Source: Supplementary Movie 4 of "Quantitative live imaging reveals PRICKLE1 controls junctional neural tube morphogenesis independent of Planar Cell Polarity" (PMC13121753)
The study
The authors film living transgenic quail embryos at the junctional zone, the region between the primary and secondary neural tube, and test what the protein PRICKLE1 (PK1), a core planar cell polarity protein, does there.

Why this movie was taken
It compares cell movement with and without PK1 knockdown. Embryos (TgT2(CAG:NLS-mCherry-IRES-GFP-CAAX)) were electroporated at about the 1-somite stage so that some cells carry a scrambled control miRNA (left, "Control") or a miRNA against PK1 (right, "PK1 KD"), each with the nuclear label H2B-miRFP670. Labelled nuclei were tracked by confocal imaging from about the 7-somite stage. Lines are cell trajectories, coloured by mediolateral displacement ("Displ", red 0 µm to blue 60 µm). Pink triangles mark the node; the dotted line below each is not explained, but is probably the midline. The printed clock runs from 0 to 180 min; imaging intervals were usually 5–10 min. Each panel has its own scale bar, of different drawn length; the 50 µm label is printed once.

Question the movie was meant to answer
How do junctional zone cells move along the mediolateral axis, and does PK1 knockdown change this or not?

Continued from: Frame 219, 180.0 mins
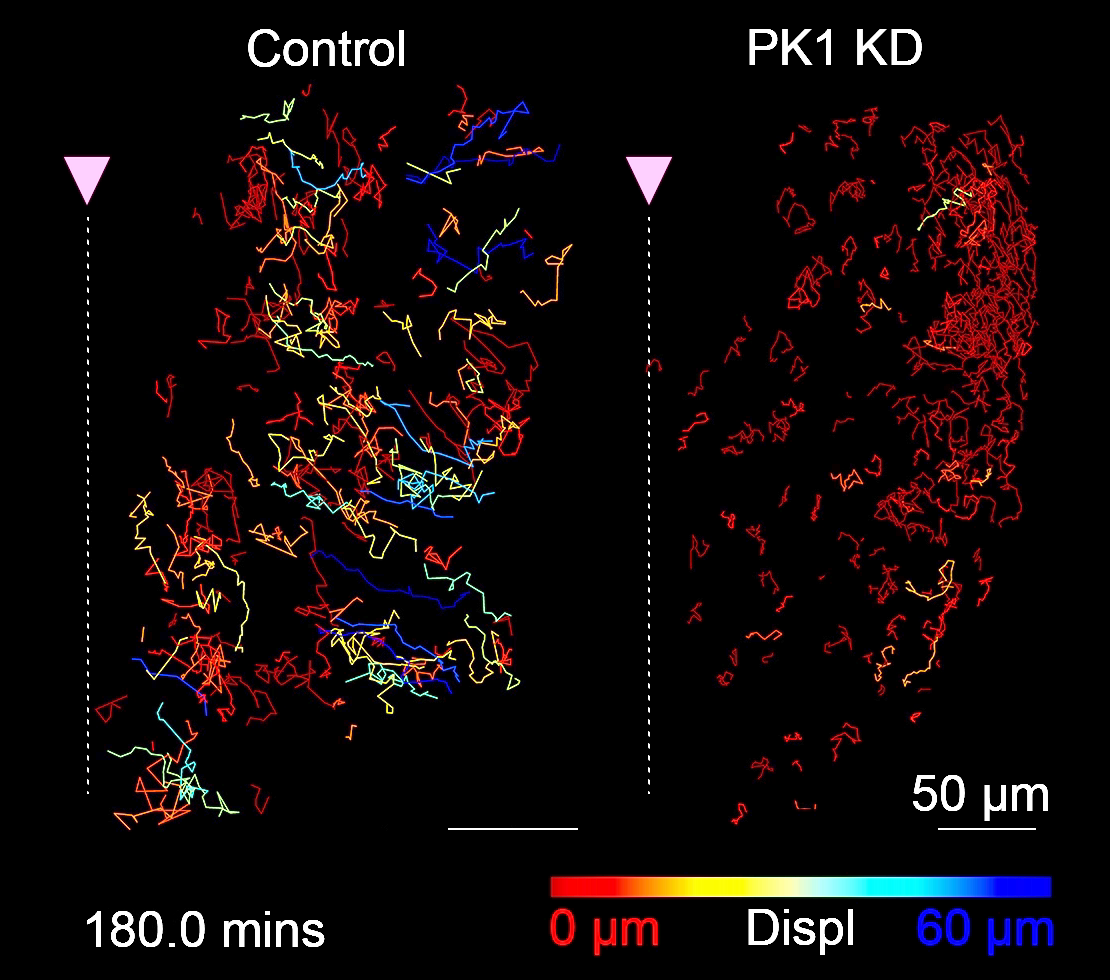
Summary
At the junctional zone, cells beside and behind the node join primary to secondary neural tube. In other vertebrate neural plates, planar polarity proteins of the Prickle family help orient actomyosin contraction for convergence (PMC9987952). Here, cells in both embryos were moving by 22.5 min without converging. From 52.5 min control cells increasingly headed medially, first posterolaterally; by 105 min lateral ones had made 35-40 µm runs while neighbours looped. Convergence continued to 180 min, when one posterolateral cell had advanced nearly 60 µm and cells near the midline had joined in. Lateral cells approached the midline faster than medial ones, drawing closer mediolaterally by about 8% per hour, and they did not spread along the axis.

PRICKLE1-depleted cells travelled at a similar speed (about 0.36 against 0.41 µm/min) but largely as one body: headward at first, laterally at 22.5-52.5 min, then tailward to 105 min. Their mediolateral spacing did not measurably tighten, and only a few advanced medially, by some 25 µm at most. PRICKLE1 therefore seems needed for directed, sustained medial movement more than for motility. Junctions, protrusions and force were not visible.

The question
Control cells move mediolaterally as a variable bias: some run far toward the midline while others wander or travel axially. Knockdown strongly reduces this movement. The frames at 105, 127.5 and 180 min show it best: about 44% of control tracks are coded above 15 µm but only 4% of knockdown tracks. Knockdown tracks lie more laterally on average, yet among cells starting over 130 µm from the midline the contrast remains (55% against 4%), so starting position alone is an unlikely explanation. The code counts medial movement only, so a zero may hide lateral travel. The shared shifts in the knockdown embryo, if they are drift, lower its coded values somewhat; the spacing between cells, which uniform drift cannot change, still shows convergence only in the control.

The movie answers clearly that the two tracked embryos differ, but only partly whether PRICKLE1 loss generally causes it. One embryo per condition, incomplete tracks, mosaic knockdown and no rescue limit that inference. Companion movies from the study agree: unmanipulated cells converge, and the posterior neuropore stays wide open in a knockdown embryo at 12.5 h while the control's is almost closed.

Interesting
Knockdown cells from midline to outer edge change direction together (0-105 min). Tissue recoil, node regression or specimen drift could each carry them. I am confident of the shared movement but not of its cause. Tracking unlabelled neighbours in the same embryo and registering to somites would separate these.

Control cells converge without spreading axially, and many posterior ones angle headward while anterolateral ones edge tailward (105-180 min). Narrowing without lengthening means cells must go somewhere else; in a companion transverse view medial control cells move ventrally, and less after knockdown, so ingression may take them up. Confidence is moderate, as depth is hidden here. Following the same nuclei in three dimensions, with and without blocked ingression, would test it.

A few knockdown cells, anterolateral and posterolateral, still advance medially, and around 127.5-157.5 min the average shift briefly matches control. Residual PRICKLE1, compensation or carriage by normal neighbours could explain this. Measuring PRICKLE1 per cell against persistence, with miRNA-resistant rescue and varied mosaic density, would distinguish these; membrane-GFP imaging could show whether such cells still exchange neighbours.

